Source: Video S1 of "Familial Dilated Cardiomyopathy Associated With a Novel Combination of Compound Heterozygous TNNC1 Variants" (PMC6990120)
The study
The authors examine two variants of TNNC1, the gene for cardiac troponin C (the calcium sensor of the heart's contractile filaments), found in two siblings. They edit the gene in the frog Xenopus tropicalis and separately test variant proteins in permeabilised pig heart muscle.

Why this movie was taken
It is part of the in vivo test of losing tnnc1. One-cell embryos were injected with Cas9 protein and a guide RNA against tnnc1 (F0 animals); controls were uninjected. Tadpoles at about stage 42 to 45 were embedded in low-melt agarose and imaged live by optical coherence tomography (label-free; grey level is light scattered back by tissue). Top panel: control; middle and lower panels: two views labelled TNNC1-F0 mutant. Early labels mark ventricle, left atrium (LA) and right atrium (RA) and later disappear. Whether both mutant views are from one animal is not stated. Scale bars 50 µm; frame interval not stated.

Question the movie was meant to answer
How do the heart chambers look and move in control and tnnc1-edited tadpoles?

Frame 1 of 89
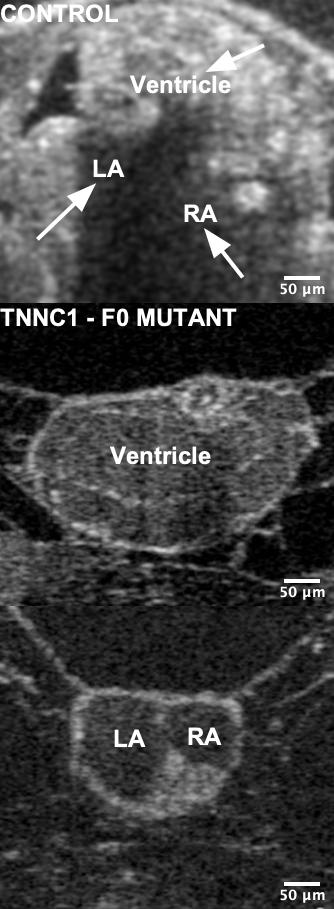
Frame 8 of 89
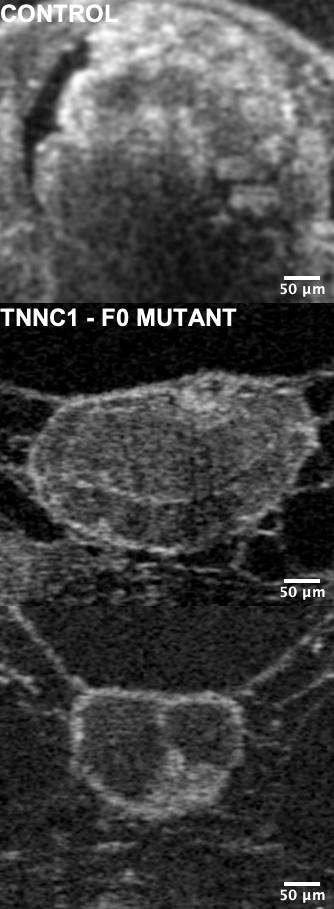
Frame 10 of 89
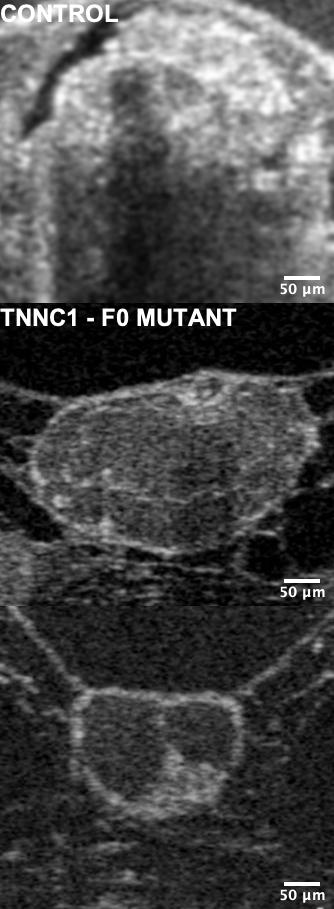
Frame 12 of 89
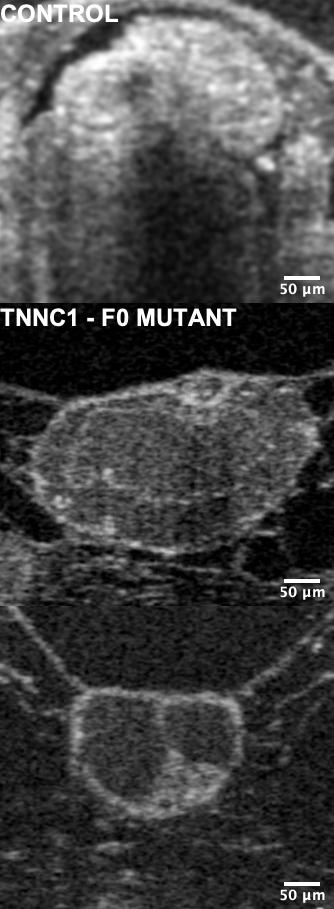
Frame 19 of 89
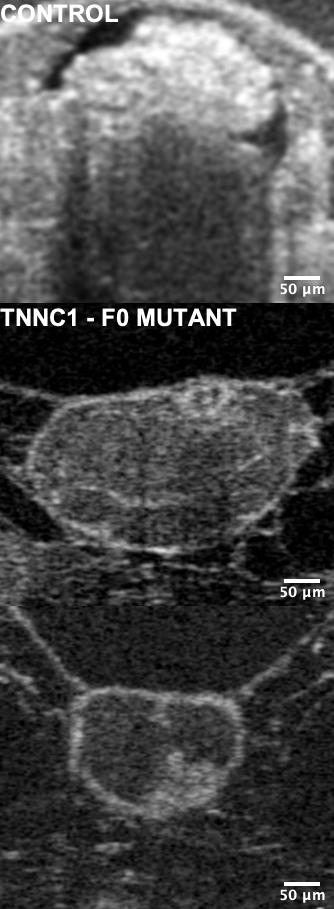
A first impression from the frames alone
The edited ventricle contains a second, moving contour, so the pulsing compartment may be smaller than the outlined sac. Seen: a beaded inner line lies well inside the rim. At some phases (clearest near 65-68 and 89) it joins an oblique strand to trace a partial inner sac. In each excursion the line lifts by about 20 µm while the outer rim moves only a few micrometres. The grain on both sides of the line looks alike, unlike the black fluid spaces outside the heart, so ordinary pericardial fluid between the layers is less likely. Inference: the line may be endocardium (or a thin inner muscle layer) separated from an outer wall by matrix, plasma or blood. If so, the unchanged outer area does not prove zero stroke volume: the inner lumen could shrink while the space around it expands. This would refine the simple reading of a dilated, thin-walled, still ventricle. Established: a frog with defective cardiac myosin has an expanded space around constricted endocardium (cited in the notes).

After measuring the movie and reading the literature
Second moving outline inside one mutant heart view
In the one view of a gene-edited tadpole heart labelled "ventricle", a second, nearly closed outline inside the apparent chamber wall moves with all four recorded beats, so the outer outline alone may not show the true size or motion of the pumping chamber.

What is untested comes first. One plane cannot say which layer either outline is, and no marker, 3D scan or flow signal is available. Everything below concerns one labelled ventricle view and four beats.

The line the first reader saw is real and is part of a ring. Traced on some beats and scored on the others, it appears in 97% of sectors at rest and 100% at peak, against 11-31% for smaller dummy rings. It encloses about 40% of the outlined area. On 4 of 4 beats, 24.7-24.9 frames apart, its lower left part rises 21-23 µm while the lower rim moves less than 2 µm. The contrast is local: the line rises only 3 µm further right, and the rim itself rises 11 µm over a round profile near the surface.

That profile's dark centre grows on 4 of 4 beats, even in a window that follows its movement. It resembles the truncus with its spiral valve, described in OCT of Xenopus; that identity is my inference, and flow is not shown. It does show that visible rhythmic motion persists in a heart described as almost motionless.

The space between outlines is nearly as bright as the inner lumen at equal depth, and its speckle does not persist as in solid tissue. This speaks against fixed jelly. Since the round profile lies in that space, I favour a thin-walled chamber within a distended pericardium (about 45%). But the fluid would have to be unusually scattering: the space beside the control heart and the mutant's other oedema spaces are black. Adjoining blood-filled chambers (30%) remain close, because Fig. 4D draws LA and RA as inner contours in a similar grey envelope. Lifted endocardium, the first reader's idea, is about 20%.

The proposed exchange, lumen shrinking while the space expands, is not shown. Area change ran from -7% to +4% by method, and in a synthetic test a true 15% loss read as 5-11%. Rocking and through-plane motion contribute. The other mutant view shows neither a second wall nor this rhythm.

The nearest opened precedent is muzak, a myosin mutant with an expanded space around narrowed endocardium but no heartbeat. What remains new is a single beating tnnc1-edited example. Its practical message is a caution for this view: the outer outline may not be the pumping chamber. A gated 3D scan following the inner wall, with a blood tracer, would decide.

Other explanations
(1) Adjoining blood-filled chambers cut together, or an atrium lying beneath the truncus: about 30%. For: nearly equal brightness on both sides. In Fig. 4D a bright rounded structure lies above inner contours called LA and RA inside a grey envelope. Against: the authors label this view ventricle; the inner contour does not merge with the lower rim.

(2) First reader's model, endocardium or thin inner layer lifted from outer myocardium: about 20%. For: thin beaded line; the myh6 mutant muzak has dilated myocardium and narrowed endocardium. Against: gap brightness close to the lumen's and speckle unlike fixed tissue, so static matrix or clear plasma is unlikely, though blood behind a porous layer would fit; the round profile lies in the gap; the supposed muscle layer moves less than 2 µm below, although passive motion of an inner layer is possible.

(3) Fold, leaflet or oblique cut of one wall: under 5%. Against: present in 97-100% of sectors on held-out beats.

(4) Ghost or overlay: under 2%. Shape and motion differ from the rim.

(5) Rocking or through-plane motion instead of pumping, compatible with all of the above: likely contributes. Upper and lower inner borders both rise (6 and up to 21 µm), bright blobs enter the plane at peaks, area change is unresolved. It could also contribute to the apparent opening of the round profile.

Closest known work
Nearest: PMC2786259 (opened), Xenopus muzak, myh6-null. Same: sarcomere defect, dilated thin-walled chambers, cardiac oedema, expanded space around narrowed endocardium. Differs: no heartbeat, few or no blood cells in the heart, no valves, fixed sections. Left as new: a live, beating tnnc1-edited example (1 view) with a ring-shaped inner contour and blood-bright fluid on both sides; its anatomy is untested.

PMC5307353 (opened): Xenopus OCT, myh6 knockdown lowers shortening and outflow excursion; outflow landmark; no inner contour in passages read.

PMC6763566 (opened): myh6 knockdown angiography; only a cited reference names TNNC1 in passages read.

PMC6463132 (opened): cardiac jelly review; OCT of separate endocardial and myocardial tubes in chick.

PMC6918781 (abstract only): zebrafish tnnt2a loss, arrested dilated heart.

Ho 2009 (zebrafish troponin C, cited by the source): not found in two searches.

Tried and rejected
Against or inconclusive: inner-area change has no stable sign and the synthetic control shows the tracer under-reads shrinkage. The 80%-size null scored partly positive because its search band reaches the real line. Time autocorrelation of speckle did not usefully separate tissue from fluid (0.04-0.10 against -0.13 to 0.01). Below the inner line brightness drops by 7-23 grey levels, which could be shadowing or a true difference in content, so "equal filling" rests on the same-depth comparisons. Gap speckle below is the least fluid-like (0.25), perhaps from shadows. Attenuation slopes inconsistent. The upper inner border and upper rim move up to 2-3 frames ahead of the lower inner line, which fits rocking as well as contraction. Lower mutant panel: no peak at the 24.8-frame period (5% of variance versus 44% in the middle panel); weak maximum near 32-34 frames with under three cycles, so it does not repeat there. Control about 26 frames; rates not compared because frame intervals are unknown.

